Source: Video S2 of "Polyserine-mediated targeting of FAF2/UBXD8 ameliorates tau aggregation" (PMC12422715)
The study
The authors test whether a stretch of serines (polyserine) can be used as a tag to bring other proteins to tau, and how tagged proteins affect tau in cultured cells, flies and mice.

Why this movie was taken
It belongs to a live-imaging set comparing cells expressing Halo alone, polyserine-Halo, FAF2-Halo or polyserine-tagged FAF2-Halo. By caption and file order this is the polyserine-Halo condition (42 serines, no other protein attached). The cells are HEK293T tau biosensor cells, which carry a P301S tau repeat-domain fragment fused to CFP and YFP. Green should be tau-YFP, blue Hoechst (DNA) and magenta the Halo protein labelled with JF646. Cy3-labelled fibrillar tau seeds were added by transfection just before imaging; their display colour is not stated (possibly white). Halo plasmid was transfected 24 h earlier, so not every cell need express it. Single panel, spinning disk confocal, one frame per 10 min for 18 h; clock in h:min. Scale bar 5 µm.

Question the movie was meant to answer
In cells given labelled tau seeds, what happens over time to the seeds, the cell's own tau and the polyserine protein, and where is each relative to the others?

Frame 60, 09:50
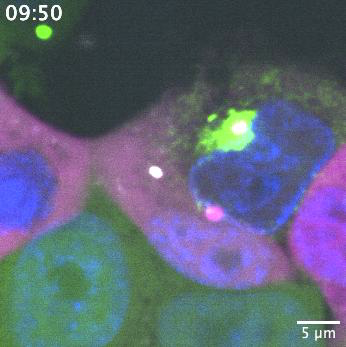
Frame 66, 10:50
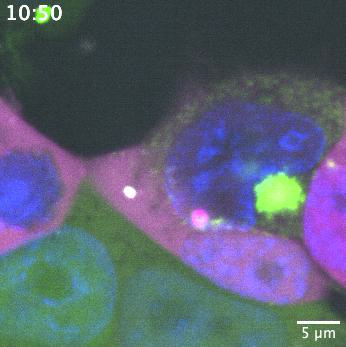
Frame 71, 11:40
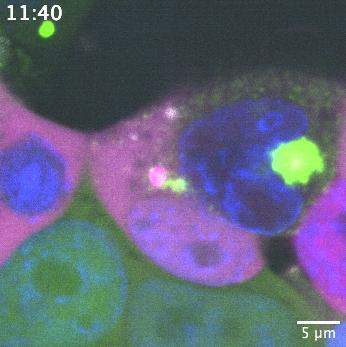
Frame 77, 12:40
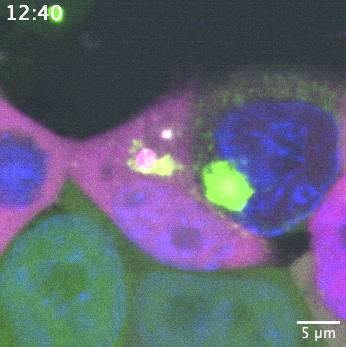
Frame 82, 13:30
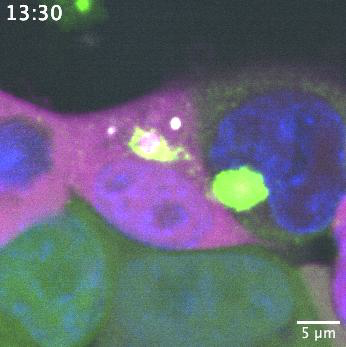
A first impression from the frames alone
A discrete polyserine-Halo body is present before most of the tau growth and persists as the core of the tau aggregate. Seen: a smooth Halo-rich body about 2 µm wide appears at 09:20. A small tau-YFP patch sits beside it from about 10:40. Tau expands from 12:20, cups the body by 13:30 and covers it by 14:30-14:50, while a compact core remains to 18:00. Known: earlier live imaging found most tau aggregates starting within 2 µm of 42-serine-Halo assemblies [PMC9934293]. Inference: the body may be a surface on which tau grows, with little mixing of the two, rather than polyserine being recruited through a finished aggregate. The tau outside the core shows no clear Halo excess over the cytoplasm. This is one case, and a hidden seed in or beside the body could drive the growth.

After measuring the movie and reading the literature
Tau aggregate grows around a seed-loaded polyserine body
In one cell, a round 2 µm polyserine body that already carries dim labelled-seed signal is in view before most of the cell's own tau builds up beside and then around it, as the authors' own figure of this cell shows.

Polyserine proteins form compact bodies in cells. The question is whether tau builds on such a body or the body is drawn into finished tau. This movie offers one body in one cell. The tests that would settle cause (raw channels, z-stacks, FRAP, a bleed-through control, many bodies) cannot be run here.

What is seen: a body about 1.9 µm wide is in the plane at 09:20, with almost no bright tau beside it. It arrives whole, so its formation was not recorded. Tau then rises on its lower right side from about 10:50, and only by 13:00-13:30 is it bright all round. At 13:00 and 13:50 the green profile is a ring, 156 and 169 at the centre against 226 and 243 around it. After 15:10 everything is clipped, but the Halo core remains compact to 18:00. One correction: green in the body is above cytoplasm from the first frames, so the start of tau or seed signal is not as late as 10:40.

What it means: the paper prints this cell with separate channels. Dim seed signal covers the body at 09:50, when YFP is faint, and persists at 12:20 and 17:20. The authors say polyserine assemblies enrich tau seeds and cite this movie. A seed-loaded body is therefore the best account in this cell. That the seed started the tau is inferred, and bleed-through is not excluded. The one-sided start leaves room for tau that began nearby and wrapped the body.

What speaks against a wider claim: the left Halo-rich cell forms small tau spots with no body seen, and the upper cell aggregates from a white seed. The idea of little mixing fares poorly. YFP lies over the core at 17:20, the shell's blue is slightly above cytoplasm, and Fig 1 shows PS42-Halo about 2.4-fold enriched in fixed tau aggregates across 1222 cells.

Controls: no comparable body with a tau cup appears in 0 of 3 other movies, including Halo alone, but none repeats the condition.

The biology is known. The same group found 78% of aggregates starting within 2 µm of 42-serine-Halo foci, and labelled seeds inside polyserine-containing assemblies before local tau growth. Only the timed patch, cup and shell geometry in one cell is left, and it is visible in the published insets. I rate it as in the source paper.

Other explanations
Probabilities are rough and exclusive of the best account.
1. Tau begun elsewhere meets and wraps the body: about 15%. For: the one-sided start and the upper cell's tau fringe close by at 10:00-10:30. Against: the patch stays with the body after the upper nucleus moves off from frame 71.
2. Seed-free polyserine surface templates tau (the reader's reading): about 7%. Fig 4A's seed channel over the body before main tau growth meets the reader's own refutation, unless it is bleed-through.
3. Tau already enclosed the body out of plane: about 4% as the whole account. Tau rises over many frames at stable core size, but earliest onset cannot be dated in one plane.
4. Body recruited to a finished aggregate: about 2%; contradicted by order here.
5. Nonspecific Halo body or display artefact: about 2%. A strict shape search finds the main body in 21 frames; its 1 hit in the Halo-alone movie is a small seed-like spot, and Halo-alone tau grows as irregular patches. It also gave 18 hits in the FAF2-polyserine movie, by eye irregular seed clusters or bright cytoplasm, and 4 in FAF2.

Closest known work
Nearest: PMC12422715 (source, opened) prints the same cell and the same sequence at three times.
PMC9934293 (opened): 78% of tau aggregates in 42-serine-Halo cells and 62% in SRRM2-fragment cells start within 2 µm of Halo+ foci, 50 aggregates scored. Same construct type; seeds unlabelled.
PMC12926022 (opened): labelled seeds localise in SRRM2/PNN assemblies and G3BP1-polyserine42 stress granules, not in wild-type stress granules; local tau growth is reported to follow in the PNN assemblies; PS42 sits on fibre surfaces in vitro. Differs in construct.
PMC12773705 (opened): polyserine assemblies enrich tau in neurons.
PMC8468574 (abstract only): tau itself forms hollow-shell droplets.
Left as new: only the timed side-patch, cup and shell geometry in 1 cell.

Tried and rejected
Automatic red-peak tracking drifted onto nuclei. A loose blob detector gave hundreds of hits per movie; a strict one was checked on the known body. Separating Cy3 from the merged green failed: strongly magenta pixels in the other movies already have green of about 97-159, so the body's 128 at frame 57 is not above that. Split insets were needed, and their raw values are not available. One run returned no output and was repeated. The right-hand cell could not be scored. Two searches on core-shell growth found no closer match.

